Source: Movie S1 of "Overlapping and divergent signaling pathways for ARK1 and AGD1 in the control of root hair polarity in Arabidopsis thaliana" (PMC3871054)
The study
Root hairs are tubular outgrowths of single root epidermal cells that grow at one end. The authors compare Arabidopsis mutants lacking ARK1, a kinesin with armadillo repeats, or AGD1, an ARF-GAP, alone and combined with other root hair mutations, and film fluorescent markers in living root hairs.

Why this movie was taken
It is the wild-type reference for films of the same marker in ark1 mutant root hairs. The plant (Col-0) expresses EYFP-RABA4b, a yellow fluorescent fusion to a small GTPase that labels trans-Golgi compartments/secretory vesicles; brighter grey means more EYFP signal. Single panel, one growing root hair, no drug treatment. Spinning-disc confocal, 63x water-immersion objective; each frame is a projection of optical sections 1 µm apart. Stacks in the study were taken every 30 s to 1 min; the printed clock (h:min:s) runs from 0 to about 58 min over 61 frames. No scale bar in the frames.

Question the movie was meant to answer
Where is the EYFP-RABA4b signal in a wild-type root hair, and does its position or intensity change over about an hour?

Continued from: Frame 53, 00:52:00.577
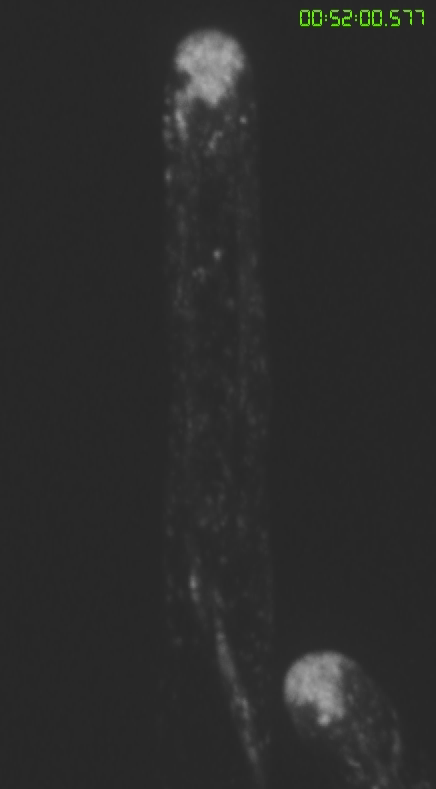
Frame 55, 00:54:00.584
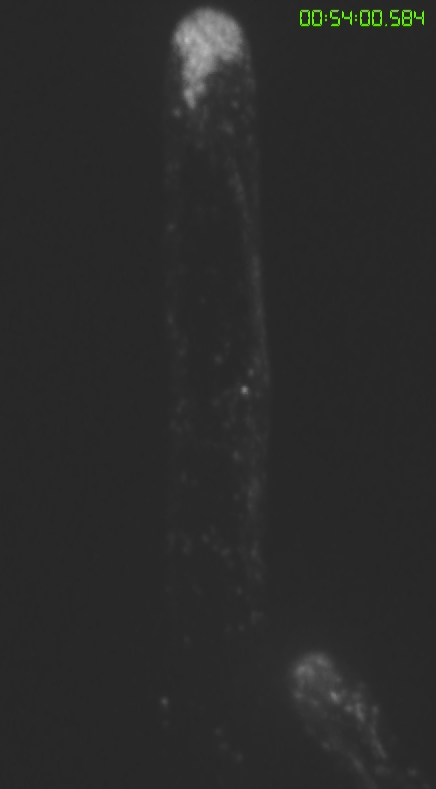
The root hair keeps its even, straight growth, about a quarter of a hair width in two minutes, while its RABA4b pool goes from blunt to one-sided. At 53 min vesicles fill the dome and end in a broad, blunt rear; by 54 min a ragged wedge trails down one flank and the opposite shoulder has thinned behind a filled apex.

At 53 min several elongated RABA4b bodies lie along the shank, probably compartments moving on actin. By 54 min most are gone, and a smooth streak runs about two hair widths along the flank opposite the wedge, curving inward toward the dome. Tail and shank stream therefore need not share a flank, unlike at 41 min. One side might carry supply and the other return, but direction is unresolved.

The neighbouring hair's pool funnels into a rootward strand at 53 min and is dim and patchy by 54 min. Its narrower outline suggests a depth shift, so this is not clear evidence of lost vesicles.

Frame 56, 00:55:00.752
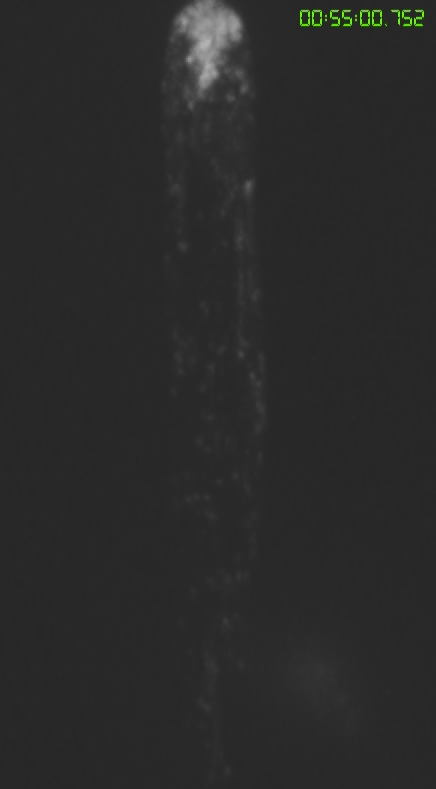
The root hair keeps growing straight. Its tip has reached the edge of the view, so this step is compatible with the earlier pace but can no longer be measured fully. The RABA4b pool swings its wedge from one flank to near the axis within a minute and now has a ragged, clumpy rear. Several bright bodies, perhaps trans-Golgi compartments, lie on the thinned shoulder beside it, while the visible dome stays filled.

The neighbouring hair has blurred to a faint haze, so the imaged depth has shifted, and the richer array of shank puncta may be a different layer rather than new compartments. Even so, RABA4b signal still follows the flank that carried the smooth streak at 54 min, now as a straight lengthwise strand with a bright body near its tipward end and beads farther back. This probably means an actin-supported route can outlast a minute while its cargo changes, although the shift could have exposed a neighbouring strand.

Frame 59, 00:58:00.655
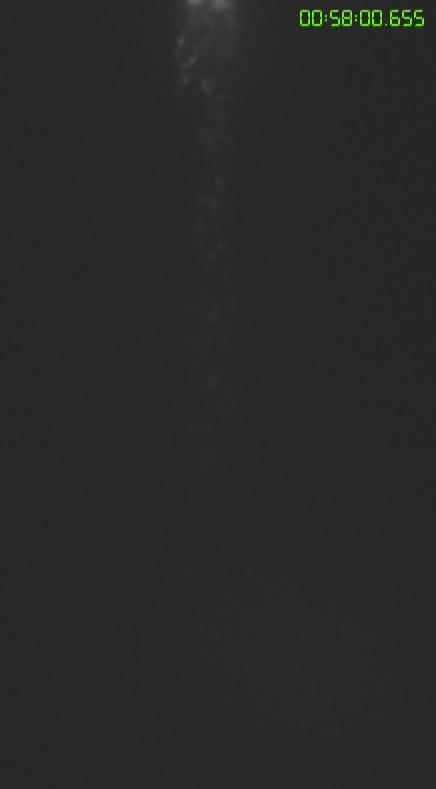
The root hair has carried its apex out of view, so final growth and apical filling can no longer be judged, but its RABA4b pool still ends just behind the dome. At 56 min the pool funnels near the axis into a hooked tail, probably vesicles turning with the streaming cytoplasm; by 57 min a ragged rear replaces it.

The shank's narrowing and near-disappearance by 58 min is probably not loss of cytoplasm or RABA4b: its rootward part vanishes first and the neighbouring hair fades too, as expected if the imaged depth drifts toward one face of a tilted cylinder. At 57 min puncta crowd across the narrowed shank instead of lining its flanks, consistent with a thin cytoplasmic layer around an unlabelled vacuole.

Over the measurable period, this wild-type cell kept RABA4b at its advancing apex while continually remodelling the pool's rear. After the brief loss at about 1 min, the dome's signal held steady for half an hour and then sank slowly, by about 10–15% by 50 min. Bleaching or the shifting depth could account for that, so it is not evidence that the cell supplied fewer vesicles, and growth did not fall with it. That persistence is the baseline for the ark1 films.

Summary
A root hair is a single cell that lengthens only at its dome. In tip-growing cells generally, secretory vesicles fuse there, supplying membrane and wall material while turgor stretches the soft wall. This cell grew straight throughout, apart from a sway of less than a tenth of its width to either side. After a brief near-stall at about 1 min, when the apex was too dim to place exactly, its tip advanced steadily but not at one speed: about 0.09 hair widths per minute until 13 min, then about 0.11, a rise of roughly a quarter to a third that lasted to the end. It had gained about 4.6 hair widths by 45 min and reached the edge of the view at 54–55 min.

EYFP-RABA4b membranes stayed concentrated in the dome and advanced with it, while the pool's rear changed every minute: compact at 13 min, slanted on opposite flanks at 9 and 23 min, tapered at 33 min, and trailing long strands at 29 and 51 min. Growth neither turned nor visibly slowed with these later changes. Local actin and calcium probably retain vesicles at the front, while streaming and organelles mould the rear. The shank carried sparse puncta and streaks, sometimes along both flanks around a dark interior (38 and 45 min), probably a vacuole; in the study's tonoplast film of another wild-type hair, vacuole lobes and the cytoplasm beside them change shape within tens of seconds. A neighbouring hair, in view from about 32 min, also had an apical pool.

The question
The signal is concentrated at the growing apex, with scattered puncta and streaks in the shank. The movie answers the position part clearly until about 54 min: the pool moves with the tip, as the frames at 0, 20, 33 and 45 min show, although its rear lengthens, shortens and switches flanks.

It answers the intensity part only partly. The dome's signal fell to about half at about 1 min and recovered by 2 min; in other wild-type hairs RABA4b at the tip also disappears and returns at random [PMC3792037]. It then held steady to about 31 min and sank by about 10–15% by 50 min. Bleaching or depth drift (42 min, and from about 54 min) could cause that slow decline, and loss of the apex from view prevents a judgement over the full hour. This is essentially one wild-type cell, and fusion is not shown.

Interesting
1. Pool shape and minute-to-minute growth are uncoupled. Asymmetry switched flanks between 23 and 25 min, yet growth stayed straight, and neither the asymmetry nor the frontal signal predicted the next minute's movement. The speed-up after 13 min also had no clear counterpart in the pool. Others likewise found no match over short times, although growth and RABA4b correlate over several minutes [PMC3792037]. I am confident of the uncoupling at one-minute sampling, less so of the cause. Faster imaging of RABA4b with a ROP or calcium reporter, plus local perturbation, could test it.

2. Thin RABA4b strands repeatedly extend rootward from the pool (29, 31 and 51 min), up to about three hair widths. They are probably return flow, but inward supply would look the same; confidence is moderate that they recur and low for direction. Photoconverting the dome pool and filming it every second or faster, with an actin marker, would show direction.

3. Bright RABA4b bodies enter the dome or border the pool (28–30 and 45 min). They could be trans-Golgi compartments supplying vesicles, or clusters leaving; confidence is low. Fast volumetric imaging with an independent trans-Golgi marker could show their identity and any exchange with the pool.

